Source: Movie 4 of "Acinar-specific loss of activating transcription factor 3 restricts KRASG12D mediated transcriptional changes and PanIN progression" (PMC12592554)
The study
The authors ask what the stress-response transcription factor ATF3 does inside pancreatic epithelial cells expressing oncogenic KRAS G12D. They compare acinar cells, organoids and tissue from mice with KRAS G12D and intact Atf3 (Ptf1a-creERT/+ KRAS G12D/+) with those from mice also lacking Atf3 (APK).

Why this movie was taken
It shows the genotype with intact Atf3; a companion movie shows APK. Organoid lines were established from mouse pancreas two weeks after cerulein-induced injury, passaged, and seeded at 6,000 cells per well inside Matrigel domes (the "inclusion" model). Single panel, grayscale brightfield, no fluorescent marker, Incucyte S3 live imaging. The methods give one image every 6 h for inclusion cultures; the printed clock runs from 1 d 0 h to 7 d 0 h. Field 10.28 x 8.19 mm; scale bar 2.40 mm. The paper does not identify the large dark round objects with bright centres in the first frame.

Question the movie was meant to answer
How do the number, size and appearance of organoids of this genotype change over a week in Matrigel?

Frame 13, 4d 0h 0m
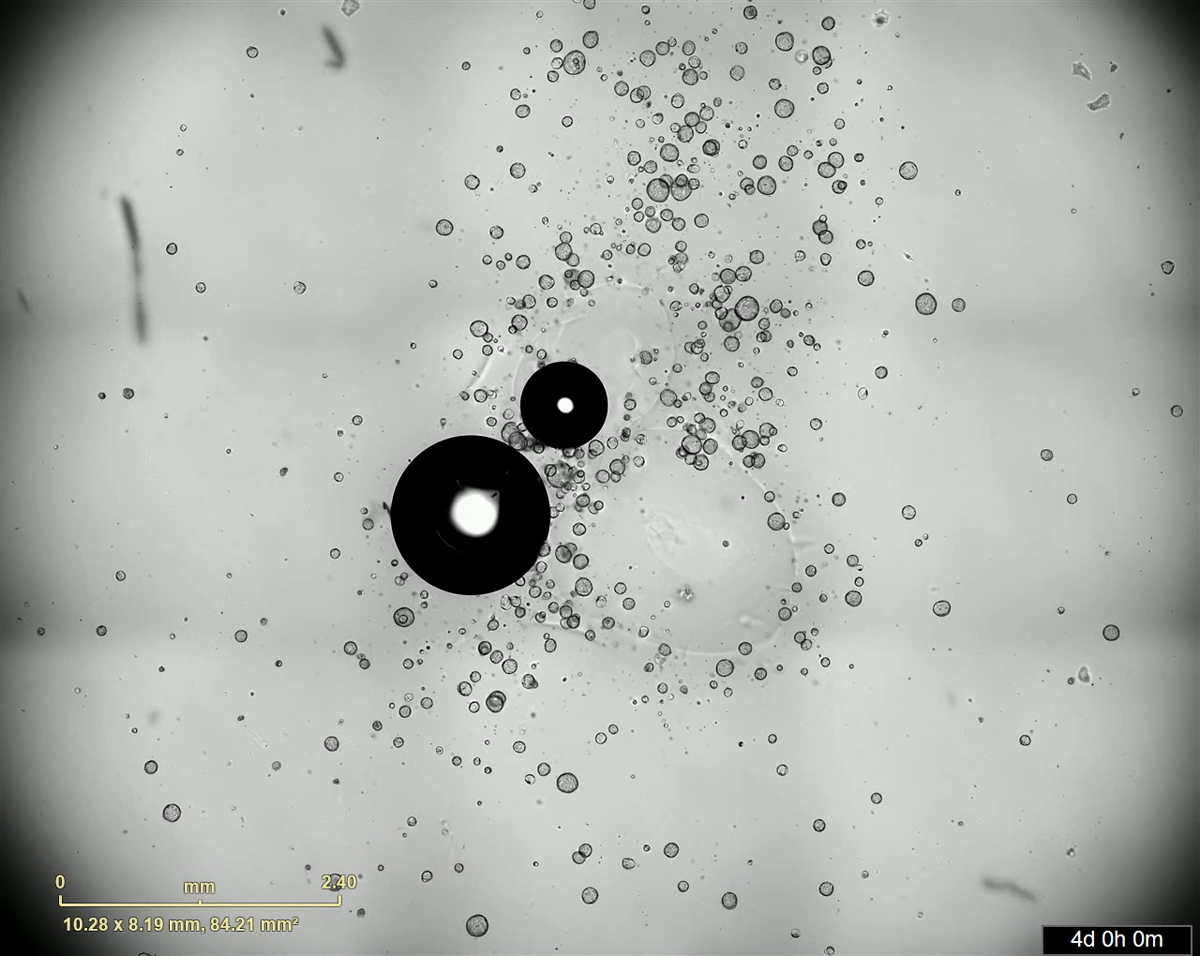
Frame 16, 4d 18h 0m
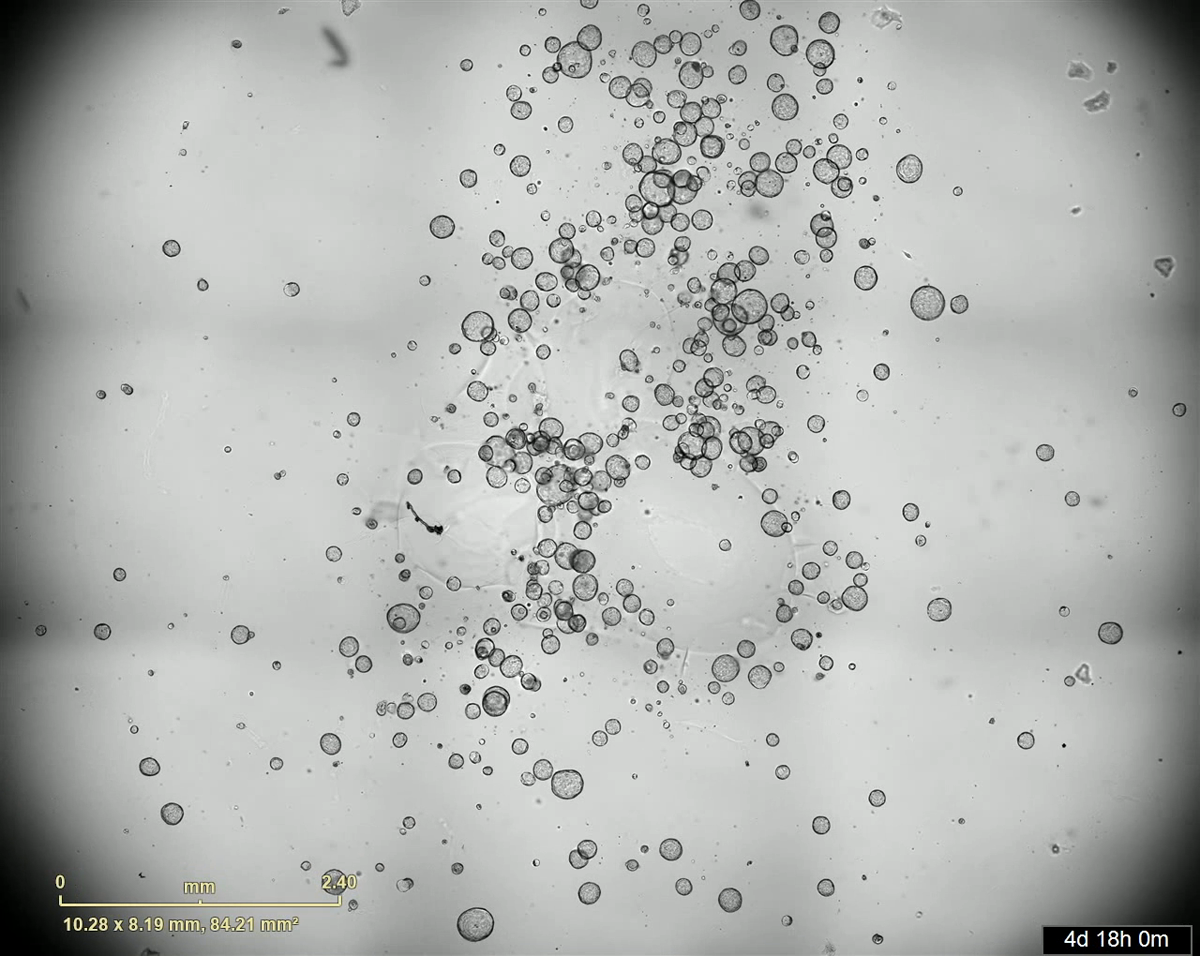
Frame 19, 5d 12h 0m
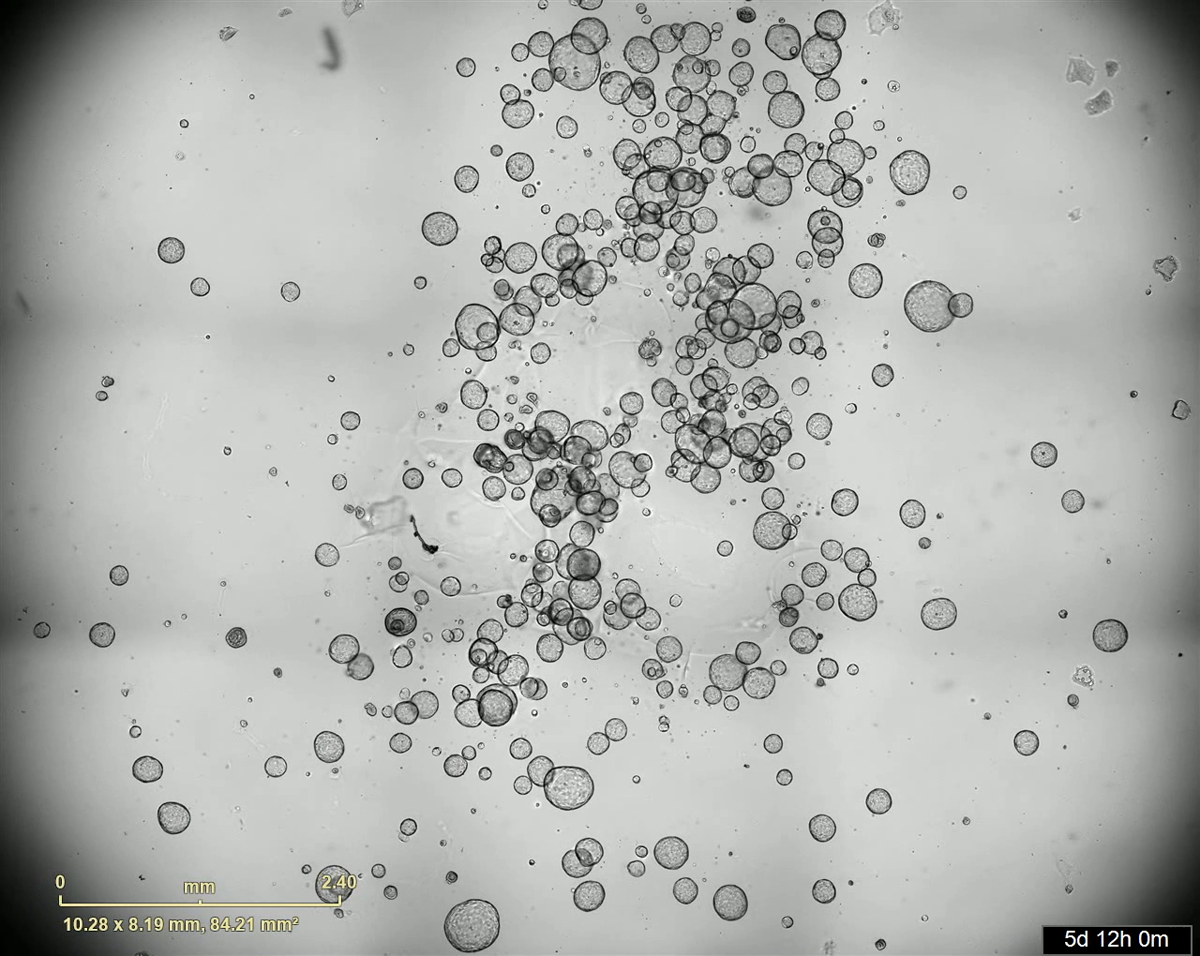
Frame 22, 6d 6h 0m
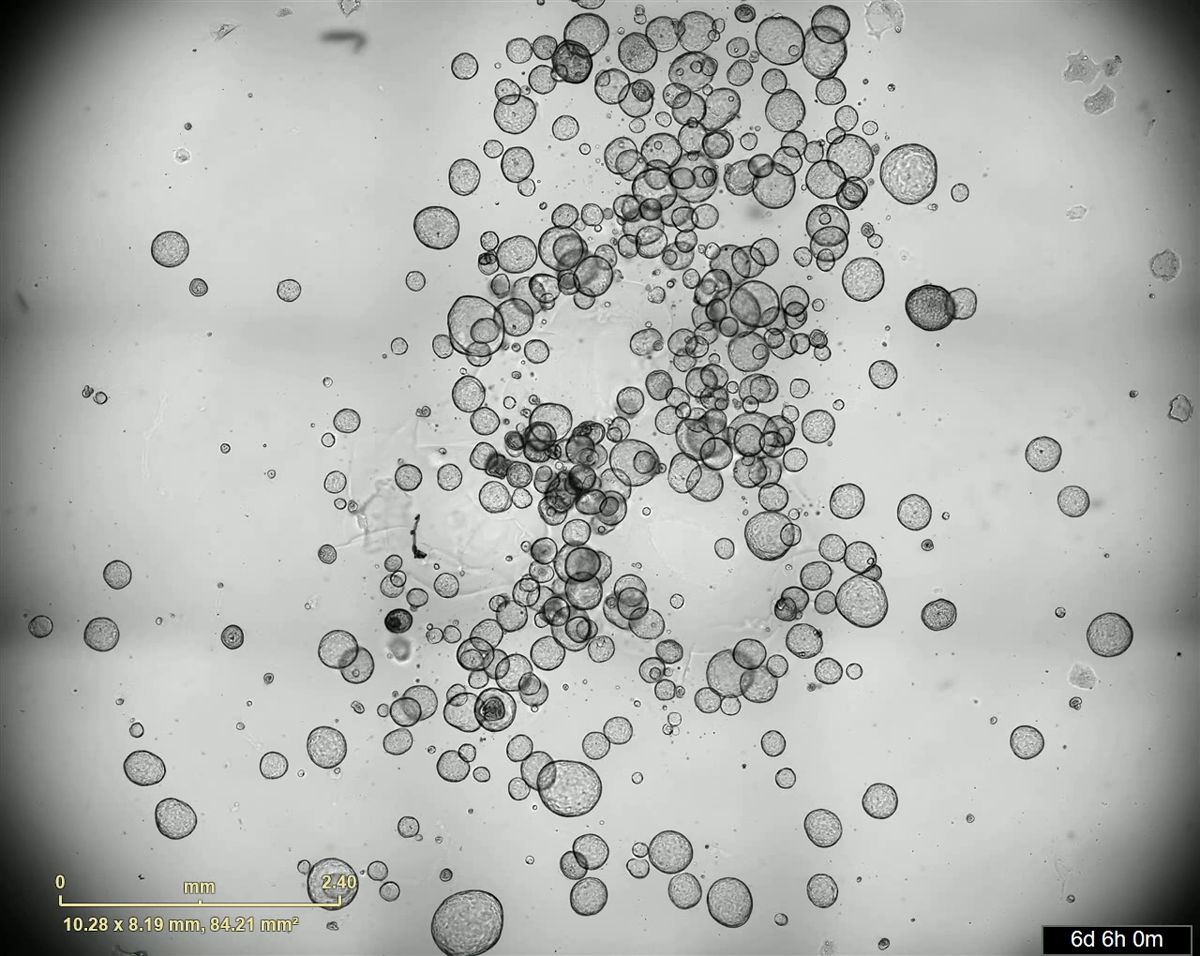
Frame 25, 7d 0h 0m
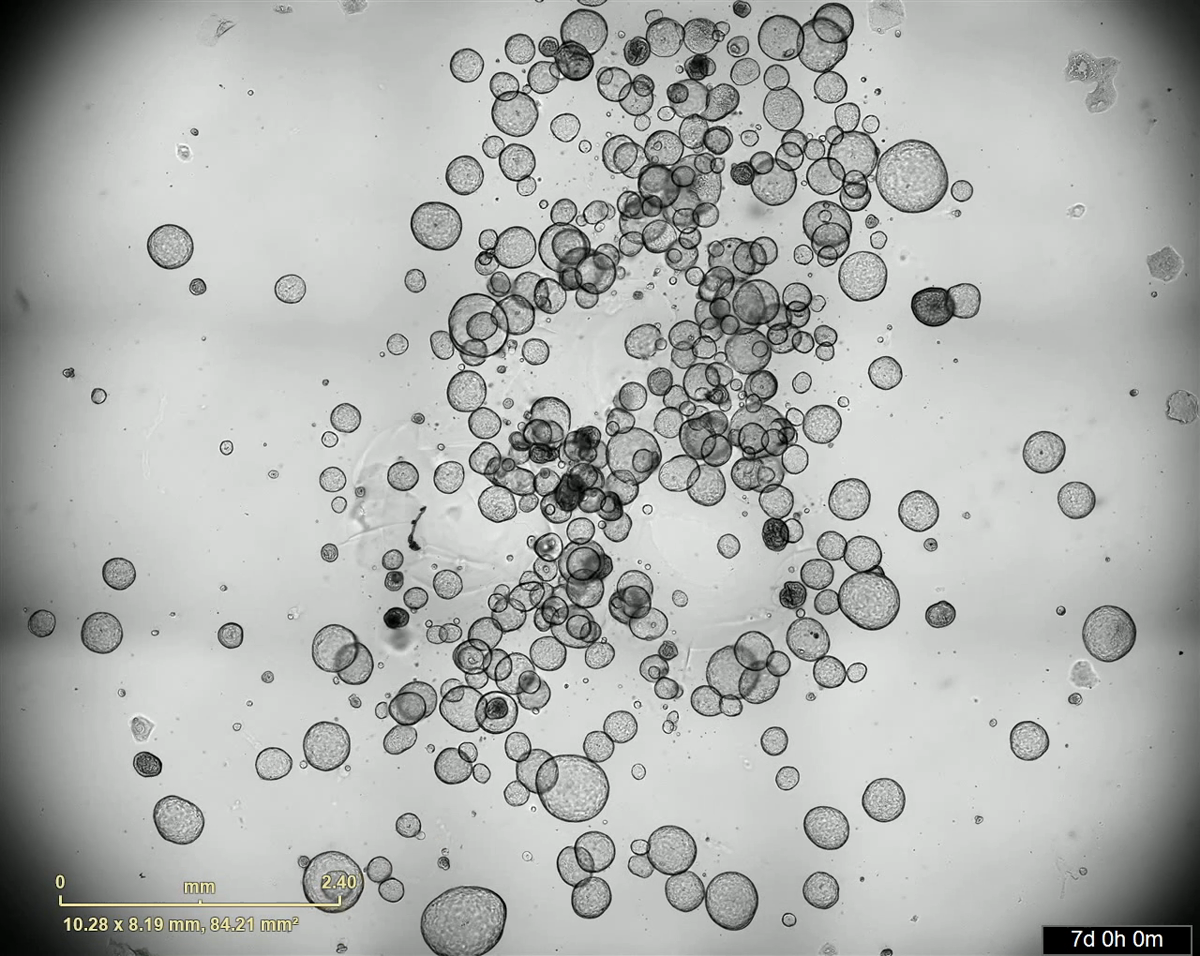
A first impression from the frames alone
Collapsed cysts reseal and refill, one of them through more than one cycle. Seen: one organoid shrinks and darkens by 4d 18h, refills by 5d 12h to 5d 18h, then shrinks again. A neighbour crumples at 5d 6h and ends as a smooth, pale cyst of about 300 µm, larger than before. An isolated one collapses at 5d 12h and regains its width by day 7. Known: mouse pancreas organoids elsewhere show size oscillations. Inference: these KRAS G12D epithelia can repair a breach and resume secretion. Refilling takes many hours to about a day or more, while each loss fits inside one 6 h step. The large cysts that collapsed from about 500 µm did not refill within the movie, so repair may depend on size, or there may simply not have been enough time.

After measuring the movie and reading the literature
Small pancreas cysts often deflate and refill
Small hollow mouse pancreas organoids carrying a cancer-driving KRAS mutation often deflate, darken and swell back within 6 to 36 hours, mostly before day 5; why they lose fluid, and whether large ones can recover, was not tested.

What cannot be settled comes first. No membrane, lumen or death marker was imaged, so a tear and its resealing are inferred. Late and large collapses, the ones the paper counts, mostly did not recover within the movie.

What is seen is solid. All three organoids named by the first reader shrink, darken and swell again. A goes from 183 to 160 um, crumples, and ends at 286 um. B goes from 191 to 160, up to 269, then down to 202 um. Isolated C falls from 251 to 203 um in one 6 h step and is back at 248 um after 36 h, still darker than before.

Tracking isolated organoids gave 32 shrink-and-darken events in 24 organoids. Of 25 events followed for at least 12 h (19 organoids), 16 (12 organoids) regained their earlier diameter, in 6 to 36 h. Tracked neighbours kept growing in the same frames, which argues against focus. Two of the reader's timing statements need softening: 6 of the 16 recoveries took one 6 h step, and B's losses took more than one.

The counts also limit the claim. Twenty of the 25 events began at 80-130 um. Recovery was 14 of 17 before day 5, 2 of 5 on day 5, and 0 of 3 after day 6. Only 1 of 3 events above 200 um recovered, and a 512 um cyst did not refill in 18 h. Age, size and follow-up time are tangled, so a size limit to repair is neither shown nor excluded.

The movie without Atf3 shows the same behaviour: 14 of 19 followed events, in 13 of 17 organoids, recovered. One APK organoid deflated, refilled, then became a black wrinkled mass. Cycling is therefore not peculiar to the Atf3-intact line; one culture each allows no rate comparison.

The best explanation is loss and regain of luminal fluid. Rupture, a leak, absorption or contraction could each cause the loss.

The source paper reports collapse and links it to death with propidium iodide. I found no refilling in the passages searched, Figs 3-5, or the supplementary text and figure examined. The closest known work, PMC7903752, already describes collapse and re-expansion of mouse pancreas organoids, mainly below 400 um. What remains new is the KRAS G12D setting and deflated states lasting many hours rather than 0.5-2 h. This is a new case of a known behaviour, with a small caution that a dark, shrunken small organoid is not always dead.

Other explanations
1. Focus or stage change: against, neighbours do not shrink and walls fold. <3%. No focal stack exists.
2. Neighbour overlap or segmentation merging: possible in the crowd; A has debris and a small cyst beside it. Against: C and many small ones are isolated. <5% overall; fusion may add to A's final size (about 15%).
3. Fluid absorption or leak without a tear: not excluded, about 30%. B's slow second loss fits it better than a burst.
4. Active wall contraction: not excluded, about 15%.
5. Death followed by overgrowth of survivors: could fit C (36 h), hard to fit 6 h refills (6 of 16 here, 6 of 14 in APK). About 10% for some cases.
6. Disturbance by the shrinking bubbles: A and B lie near them, but events occur across the field and in APK, where viewed frames show no such bubbles. <5% in general.
7. Size or age limits recovery: compatible with 14/17, 2/5, 0/3 over time and with F, but confounded with short follow-up; E (237 um) recovered. Undecided.

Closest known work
PMC7903752 (opened): mouse pancreas organoids inflate, suddenly collapse and re-expand ("size oscillation"), frequent below 400 um diameter and much less above; modelled as osmotic pressure, rupture and deflation. SAME: tissue, reversible collapse, repeated cycles, small organoids. DIFFERENT: no KRAS mutation or Atf3 loss in the passages read; oscillations last 30 min to 2 h and none in the first 80 h in the three organoids analysed, versus deflated for 6-36 h and from about day 2-3 here (6 h sampling selects long ones). LEFT AS NEW: occurrence in KRAS G12D organoids with and without Atf3, and the longer recovery.
Abstracts only, not opened: PMC12807866 (permeability and pressure shape pancreatic organoid lumens), PMC12238380 (lumen fusion and pressure, pancreatic spheres), PMC11269295 (lumen formation in pancreatic cancer organoids). A KRAS-specific search found no closer match.

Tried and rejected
My earlier wider claim, that day-7 collapse counts substantially mix transient deflation with death, is withdrawn: late recovery was 0/3 and 2/4 events. First edge fit failed on overlay; second had offset seeds for f16-18 and was redone. Threshold segmentation merges A and B with neighbours. Tracking misses most large overlapping cysts; no APK event >=200 um was tracked, so large end-stage collapses, visible in checks, are undercounted and the recovery fractions are biased towards small organoids. H's contour at f24-25 lies inside the black mass. J recovered only partly. Events were not all visually checked: the montage covers 16 (main) and 14 (APK) recovering ones. No periodicity test at 6 h sampling. One culture per genotype, so no genotype statistics.

